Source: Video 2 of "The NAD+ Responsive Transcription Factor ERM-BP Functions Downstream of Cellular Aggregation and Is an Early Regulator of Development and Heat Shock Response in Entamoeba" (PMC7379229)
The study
The authors alter ERM-BP, a transcription factor that responds to NAD+, in Entamoeba parasites by silencing, overexpression or mutation, and examine encystation, multinucleated giant cells and the response to heat shock.

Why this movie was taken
It belongs to the description of multinucleated giant cells in encysting cultures. Live E. invadens were kept in encystation medium (low glucose, osmotic stress) for 72 h in a 96-well plate. The text cites the movie for control cells; the caption gives no genotype. Single merged view: bright field (grey), Cyto11 (green, cell-permeable DNA stain) and calcofluor white (blue, cyst wall). 20x objective; images captured at 1 s intervals, played at 3 frames per second; no clock is printed. The printed scale bar is 75 µm.

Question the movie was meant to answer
What do the cells in a 72 h encystation culture look like, how is their DNA stain arranged, and how, if at all, do they move or change shape over time?

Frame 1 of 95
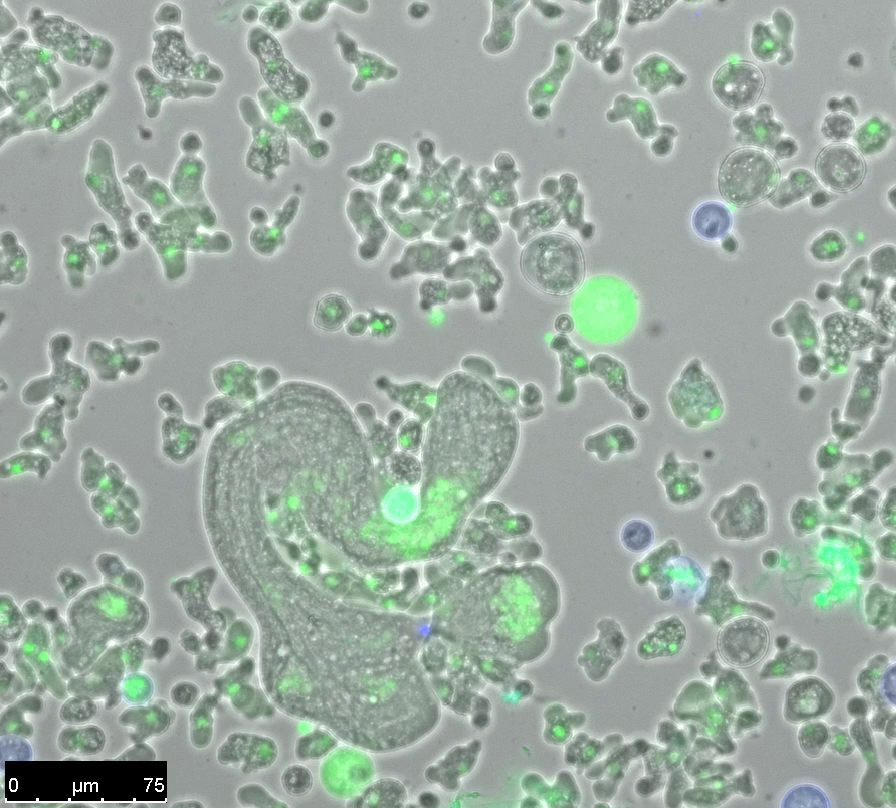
Entamoeba trophozoites are amoebae that crawl by actomyosin contraction, which pushes cytoplasm into blunt pseudopods. When glucose is low and the medium osmotically stressful, they normally clump, round up and secrete a chitin wall, which calcofluor reports, while the nucleus divides to four. Earlier time-lapse work on E. invadens found that some encysting cells instead become multinucleated giant cells by repeated fusion (PMC6079502). ERM-BP, which responds to NAD+, is thought to influence these fates; this movie asks how the cells behave over seconds.

At 72 h the culture is far from synchronous. Most cells are still irregular and lobed, singly or in clumps, usually with one or a few compact Cyto11 spots, probably nuclei. Only a few round cells carry calcofluor-stained walls; other rounded cells lack the stain and may be precysts. Uniformly Cyto11-filled spheres are probably dying cells. One of them, lodged in the giant's inner curve, also takes calcofluor, so it may be a damaged cyst.

One giant cell, well over 100 µm across, curls around smaller amoebae. Its Cyto11 signal lies mainly in a broad, granular patch, consistent with many clustered nuclei, although single nuclei are not resolved. A neighbouring lobe holds a second patch and may be joined to it or a separate cell. Granules lined up along the giant's flank suggest cytoplasmic streaming, which later frames can test.

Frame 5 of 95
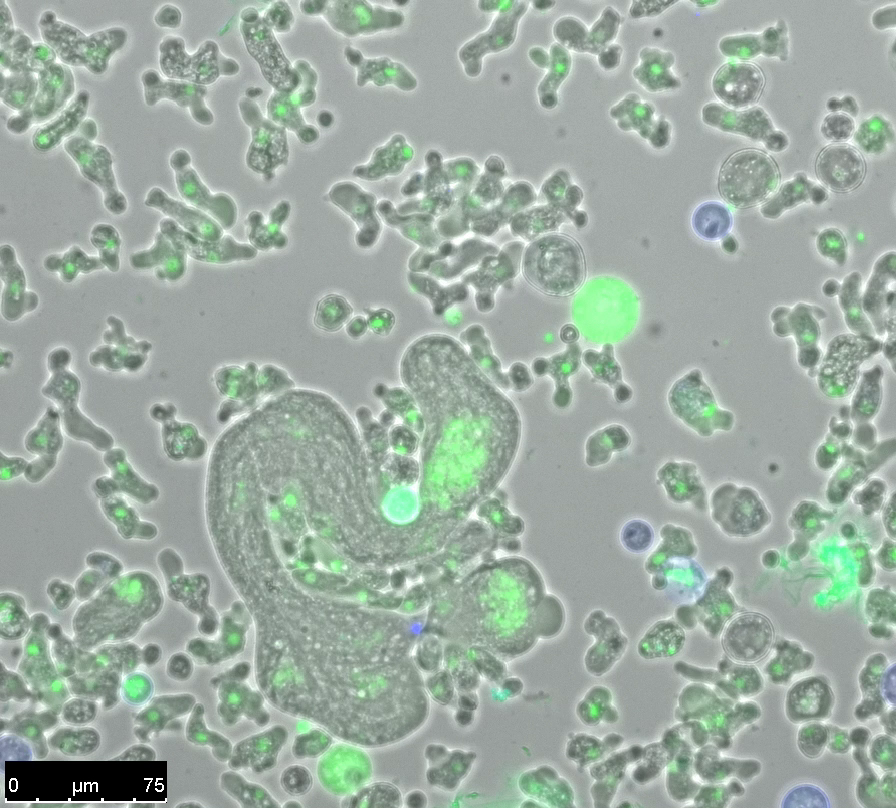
The giant cell is driving its cytoplasm into one arm. Within about 4 s its main Cyto11 mass slides from the bend into the arm, roughly 25 µm or 6-7 µm/s, while the tip advances some 20 µm and curves. This supports the streaming suggested earlier. Actomyosin contraction elsewhere in the cortex probably raises internal pressure and pushes fluid toward a more yielding tip; the frames do not show where that force arises. The mass travels together, so its probable nuclei seem to be carried as cargo. Flow is uneven: fainter Cyto11 patches in the broad opposite end barely move, although that end draws in slightly.

The neighbouring lobe pushes out a clear, granule-free bulge, probably a hyaline pseudopod or bleb, while its Cyto11 patch shifts slightly away from it. This independent behaviour favours a separate cell, but does not rule out a connection. Small amoebae extend and bend, whereas calcofluor-walled cysts stay put, consistent with walls preventing crawling.

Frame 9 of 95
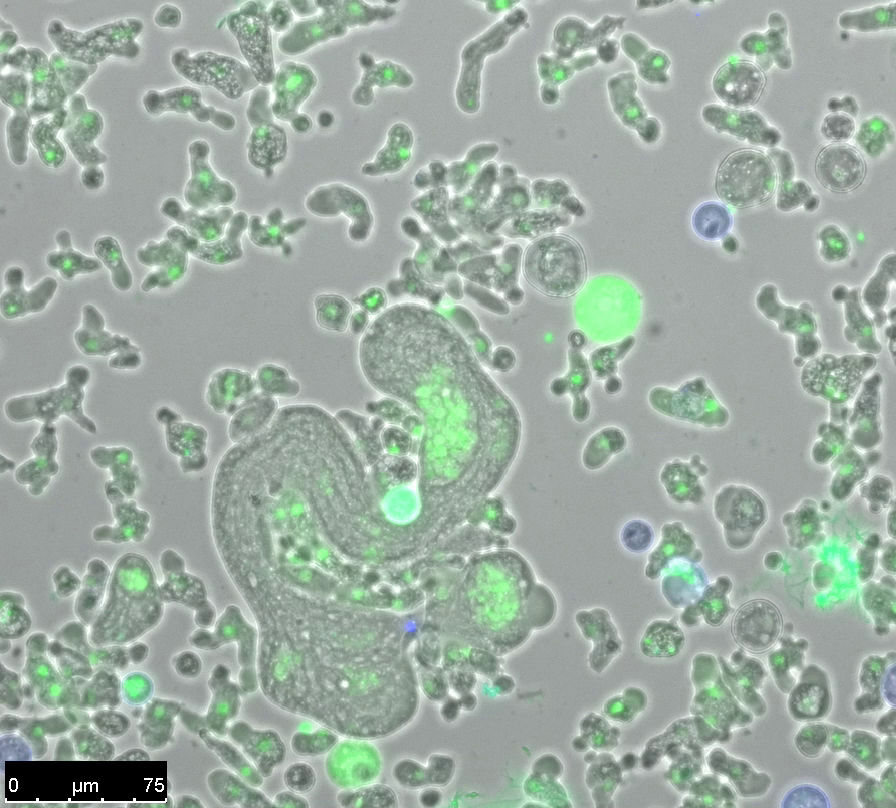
The giant cell keeps filling the same arm, and its tip advances about 20 µm in 4 s, swelling and bending toward neighbouring amoebae. Volume seems to come from the cell body, since the outer bend draws in by several micrometres as the tip fills. This is what pressure-driven flow would look like, although traction or local cortical weakening at the tip could contribute.

Small Cyto11 patches travel around the bend into the inner limb at more than 10 µm/s, while the main mass slows to about 4 µm/s. Its bulk, contact with the cortex or entanglement may hold it back, as cytoplasm probably slips past. The mass now separates into many rounded lumps, strengthening the case for clustered nuclei, and it elongates without scattering. Patches in the broad far end remain nearly still.

The neighbouring lobe's clear bulge persists without filling with granules, so it is not yet carrying flow. The tip displaces small amoebae, but none visibly fuse.

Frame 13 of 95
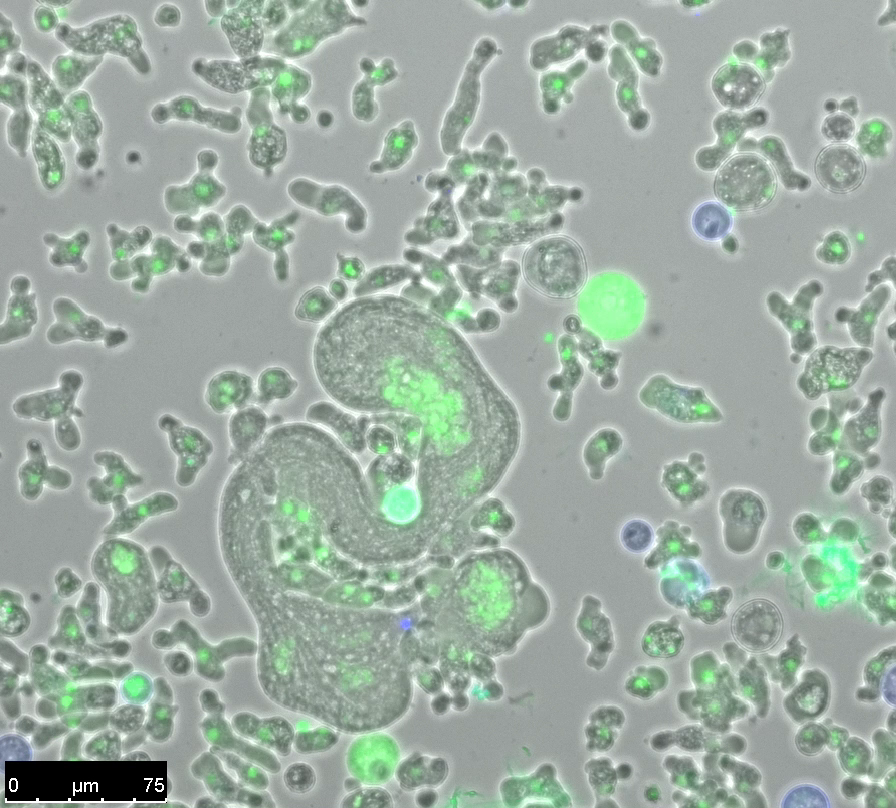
The giant cell keeps moving its contents into the leading arm, and cytoplasm now visibly flows past the main Cyto11 mass. A faint Cyto11 patch runs along the arm's outer side at about 12-17 µm/s, overtaking the mass, which creeps at roughly 4 µm/s. This supports the slip guessed earlier: the probable nuclear cluster is dragged slowly, while smaller cargo moves with the surrounding fluid.

A dark inclusion, perhaps ingested or undigested material, acts as a natural tracer. It rounds the bend and descends the inner limb at over 10 µm/s, showing that the two limbs share a continuous cytoplasm. The tip advances and swells another 20-25 µm as the bend's crest withdraws about 8 µm, consistent with volume being moved forward by contraction behind it.

Cyto11 patches in the broad far end still barely move, so that cytoplasm may be gelled or off the main flow path. The tip nudges small amoebae aside, again without visible fusion.

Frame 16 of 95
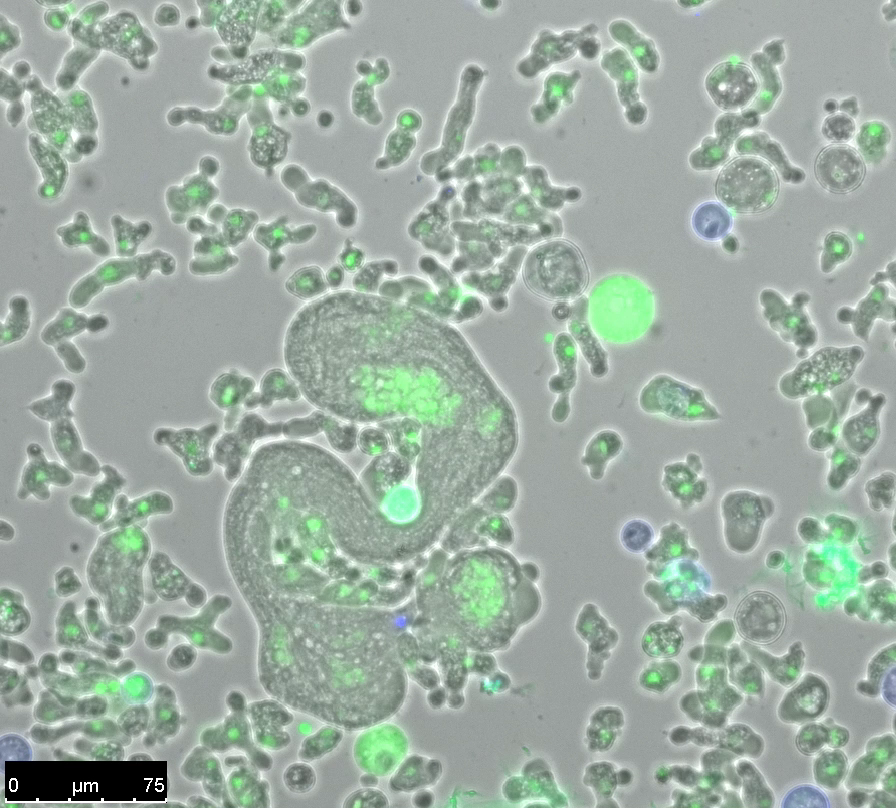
The giant cell keeps pushing cytoplasm into the same arm, and the flow now appears to slow and spread as it reaches the swelling tip. The faint Cyto11 patch that overtook the main mass has rounded the arm's curve and fanned out behind the tip, averaging about 8 µm/s, compared with 12-17 µm/s earlier. Further back, a smaller patch still climbs the arm's outer side at about 11 µm/s. The tip advances roughly 15 µm in 3 s as the bend's crest withdraws about 10 µm, again consistent with contents being transferred forward.

The probable nuclear cluster still creeps at about 4 µm/s, but it turns to follow the arm and stays together. Some binding or crowding may hold it, since simple shear would tend to string it out.

A small amoeba stretches along the space opened by the receding crest, and the neighbouring lobe's clear bulge flattens somewhat without visibly filling with granules. Fusion is still not seen.

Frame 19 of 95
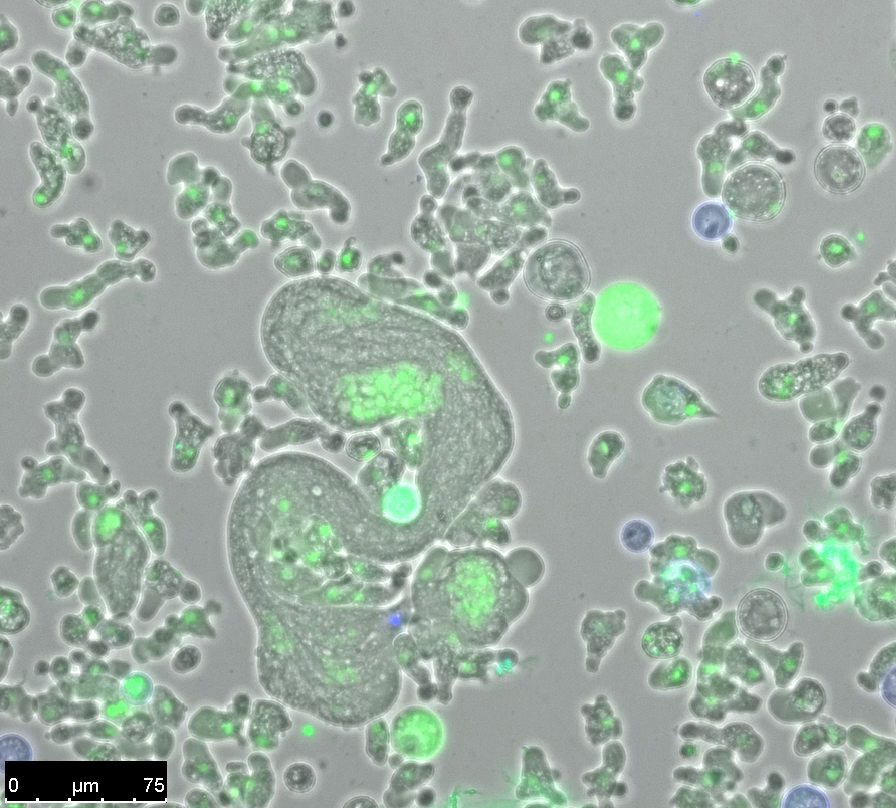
The giant cell keeps feeding the same arm at a steady pace: its tip advances about 4-5 µm each second while the outer bend recedes a few micrometres. The dark inclusion leaves the inner limb and turns into the base of the leading arm, extending the route along which the limbs share cytoplasm.

A small Cyto11 patch climbs the arm at about 9 µm/s, while the main mass creeps at about 3 µm/s. The mass shortens slightly and its trailing lumps draw in, so this probable nuclear cluster stays cohesive despite faster flow around it. In the broad end, granules lie along curved lines and its two Cyto11 patches begin to behave differently: the one nearest the limb drifts toward it at about 2 µm/s, while the other moves at only about 1 µm/s. The rear is therefore starting to supply the flow at the limb's mouth, with little exchange deeper in.

The neighbouring lobe loses its flattened clear margin as a rounder, granule-free bulge stands out nearby, as if its cortex yields at a new spot. Small amoebae in the giant's inner pocket keep distinct outlines, with no fusion seen.

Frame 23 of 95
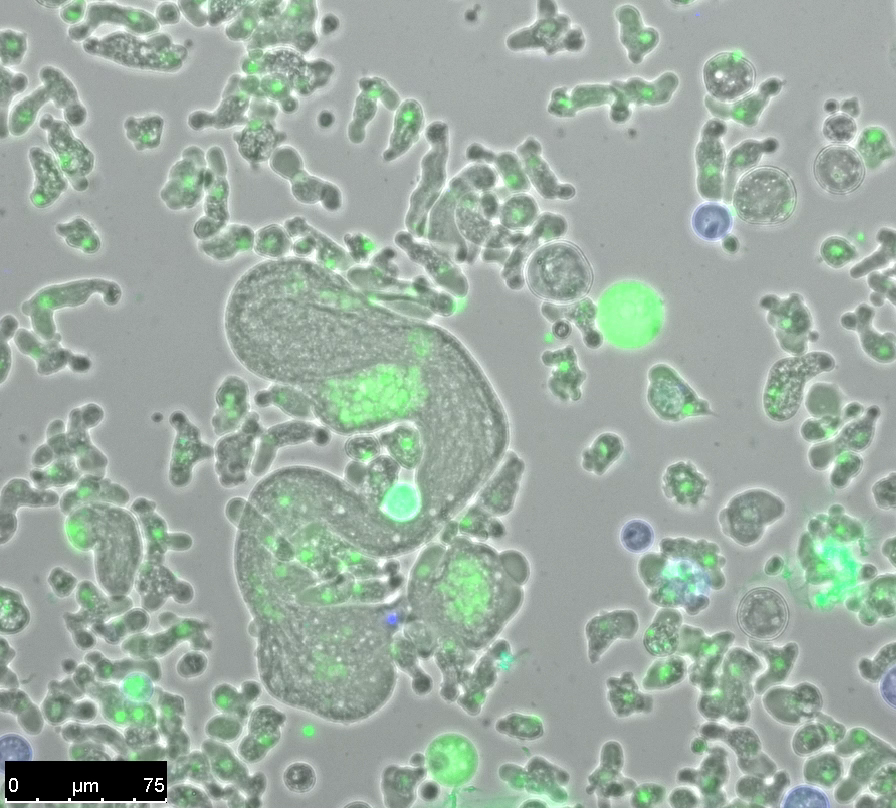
The giant cell is now drawing probable nuclear cargo out of its broad rear. The Cyto11 patch nearest the limb stretches into a string and speeds up from about 3 to 8 µm/s as it enters the limb, while the second rear patch stays behind at about 1 µm/s. Cytoplasm at the limb's mouth has thus joined the stream. Ahead, the leading tip advances about 18 µm in 4 s, the inner bend's crest recedes about 6 µm and the broad end draws in slightly. The main Cyto11 mass creeps at only about 2 µm/s, as a faint patch on the arm's outer side passes it at about 5 µm/s, so tip advance does not depend on how fast this bulky cargo travels.

A smaller granular cell to the side behaves similarly but abruptly. It holds its Cyto11 patch still for about 3 s, then the patch apparently shifts some 15 µm into a side lobe within a second, as if cortex or cytoplasm suddenly gave way.

A clear, granule-free bulge also emerges at the giant's receding shoulder. Its outline continues across the giant, so it may be the pseudopod of an overlapping amoeba rather than the giant's own bleb. The bulge beside the neighbouring lobe shrinks without visibly filling with granules.

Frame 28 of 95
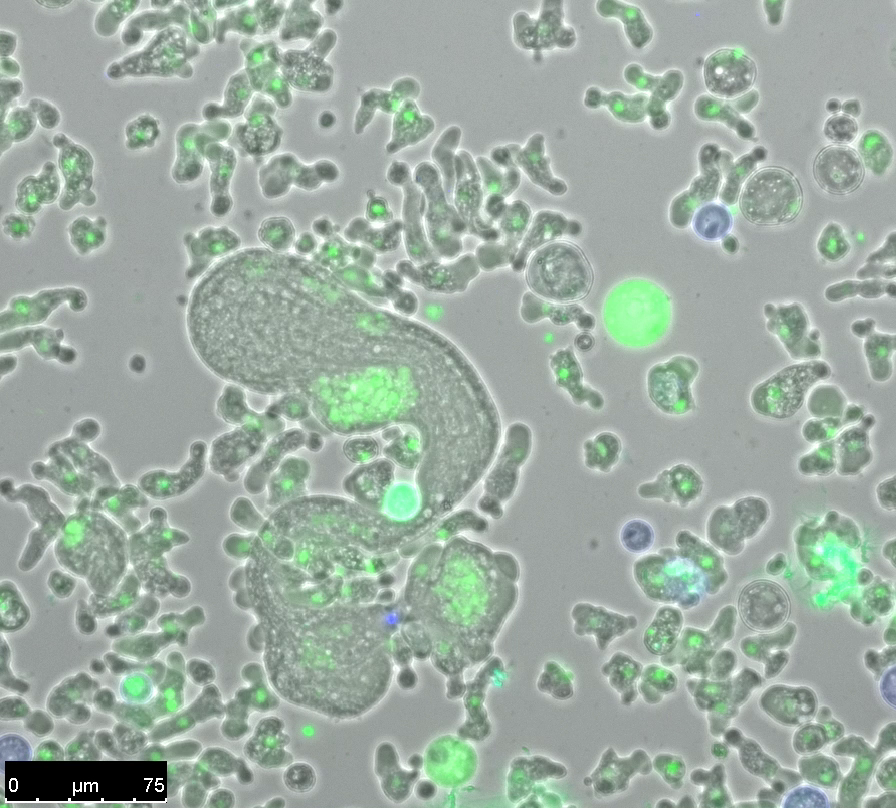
The giant cell is draining its inner limb to fill the leading arm. The limb thins to roughly two-thirds of its former width as its crest recedes about 13 µm in 5 s, while the tip advances about 18 µm, slightly slower than before. The string of Cyto11 spots drawn from the rear rounds the crest at roughly 10 µm/s and enters the inner limb, and bright vesicles pass into the arm. Probable nuclei from the rear are therefore being carried toward the front, consistent with contraction behind the bend driving bulk flow, though the contracting cortex itself is unlabelled.

The probable main nuclear cluster has almost stalled at about 1 µm/s along the arm's inner side, its lumps still packed together, as a faint Cyto11 patch passes along the outer side at about 5 µm/s. Cortical contact or binding between nuclei could hold it; neither can be seen directly.

As the shoulder withdraws, small amoebae that overlapped it now stand outside its margin, favouring the earlier reading of its clear bulge as another cell's pseudopod. Some Cyto11 spots apparently within the giant may therefore belong to overlapping cells. No fusion is visible.

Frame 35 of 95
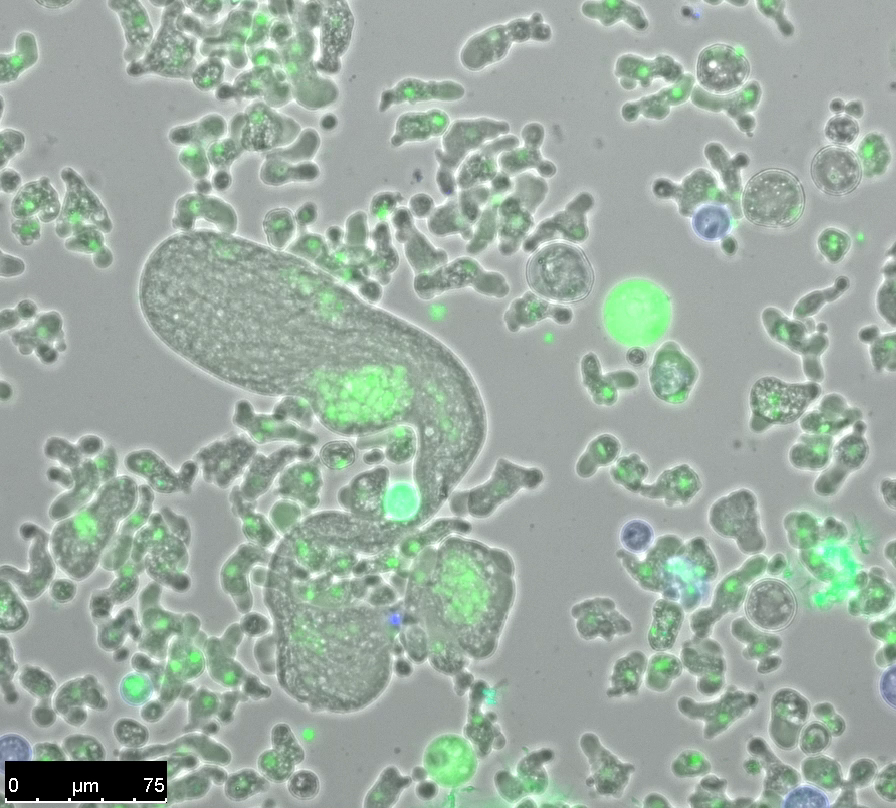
The giant cell is now drawing on its rear reserve as well as its bend. Its leading tip advances about 24 µm in 7 s (3-4 µm/s), while the bend recedes 7-8 µm and the broad far end retracts its outer side by roughly 10 µm. Where the limb passes the stationary sphere that holds both dyes, it narrows to about 10 µm. The Cyto11 spots drawn from the rear pass through here and climb into the arm, at more than 10 µm/s at first and then more slowly, so this neck still carries cytoplasm and probably nuclei.

The probable main nuclear cluster is now essentially still as a faint patch on the arm's outer side passes it at about 3 µm/s. This strengthens the case for anchoring or lodging, although flow may simply be weak along that wall.

A smaller granular cell nearby lengthens while its Cyto11 cluster shifts only modestly, so this looser coupling is not unique to the giant. Small amoebae left at the retreating margin remain distinct; none visibly fuse.

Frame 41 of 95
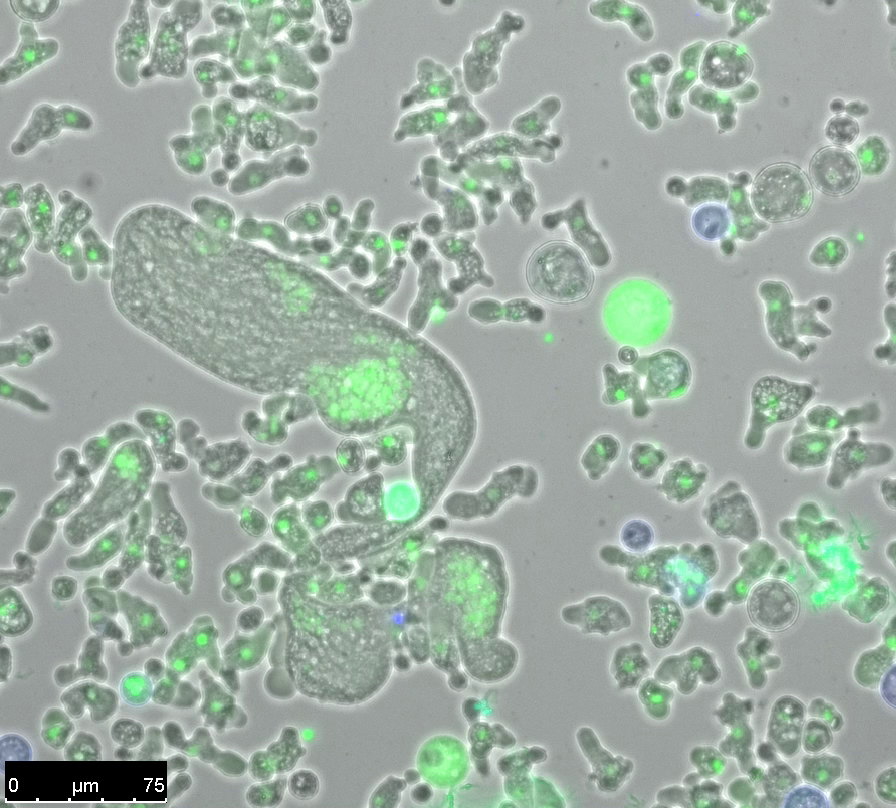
The giant cell keeps extending its leading arm, but more slowly: the tip gains about 16 µm in 6 s, just under 3 µm/s. Its probable main nuclear cluster stays parked at the arm's base, so the gap to the tip widens. The faint Cyto11 patch on the arm's outer side still moves forward at 2-3 µm/s, close to tip speed. The spot group from the rear sweeps up to the cluster's outer side at about 7 µm/s, so new cargo now lies beside the stalled mass.

The limb beside the sphere thins from about 10 to 7 µm. Granules can still be followed through it toward the broad rear although small amoebae lie against it, so it remains continuous; thinning could throttle supply and contribute to the slowing.

The neighbouring lobe's margin gains a rounded bulge about 25 µm wide within 2-3 s, perhaps a bleb. In the smaller granular cell, the Cyto11 cluster travels roughly 40 µm to the advancing end, showing that such a cluster can stream to the front. No fusion is visible.

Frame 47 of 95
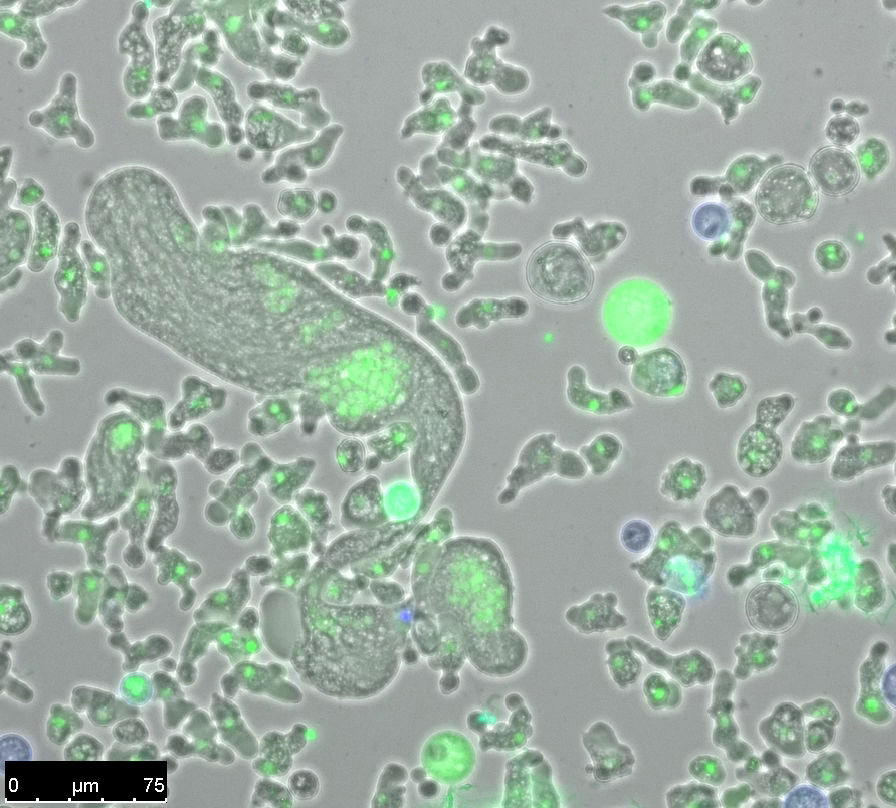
The giant cell is steering: its broad front narrows into a blunt lobe about 45 µm wide that turns aside and advances roughly 20 µm in 6 s. Granules in the arm line up toward this lobe, so flow has been redirected. The cortex probably yields there while the rest of the front stays stiffer, although neighbouring amoebae may also constrain it.

Separate Cyto11 patches travel at different speeds. The main probable nuclear cluster remains parked, the spot group leaves it behind at about 5 µm/s, and the patch ahead slows to just over 1 µm/s, so the gap between them closes. Local flow or anchoring, rather than one bulk stream, must set each speed.

The bend recedes another 5 µm and its limb thins. A granular band now curves into the broad rear, favouring continued connection, though overlap still obscures it. A clear bulge about 35 µm long swells at the rear's outer margin, probably a bleb, as would fit raised pressure there. Small amoebae remain distinct, with no fusion visible.

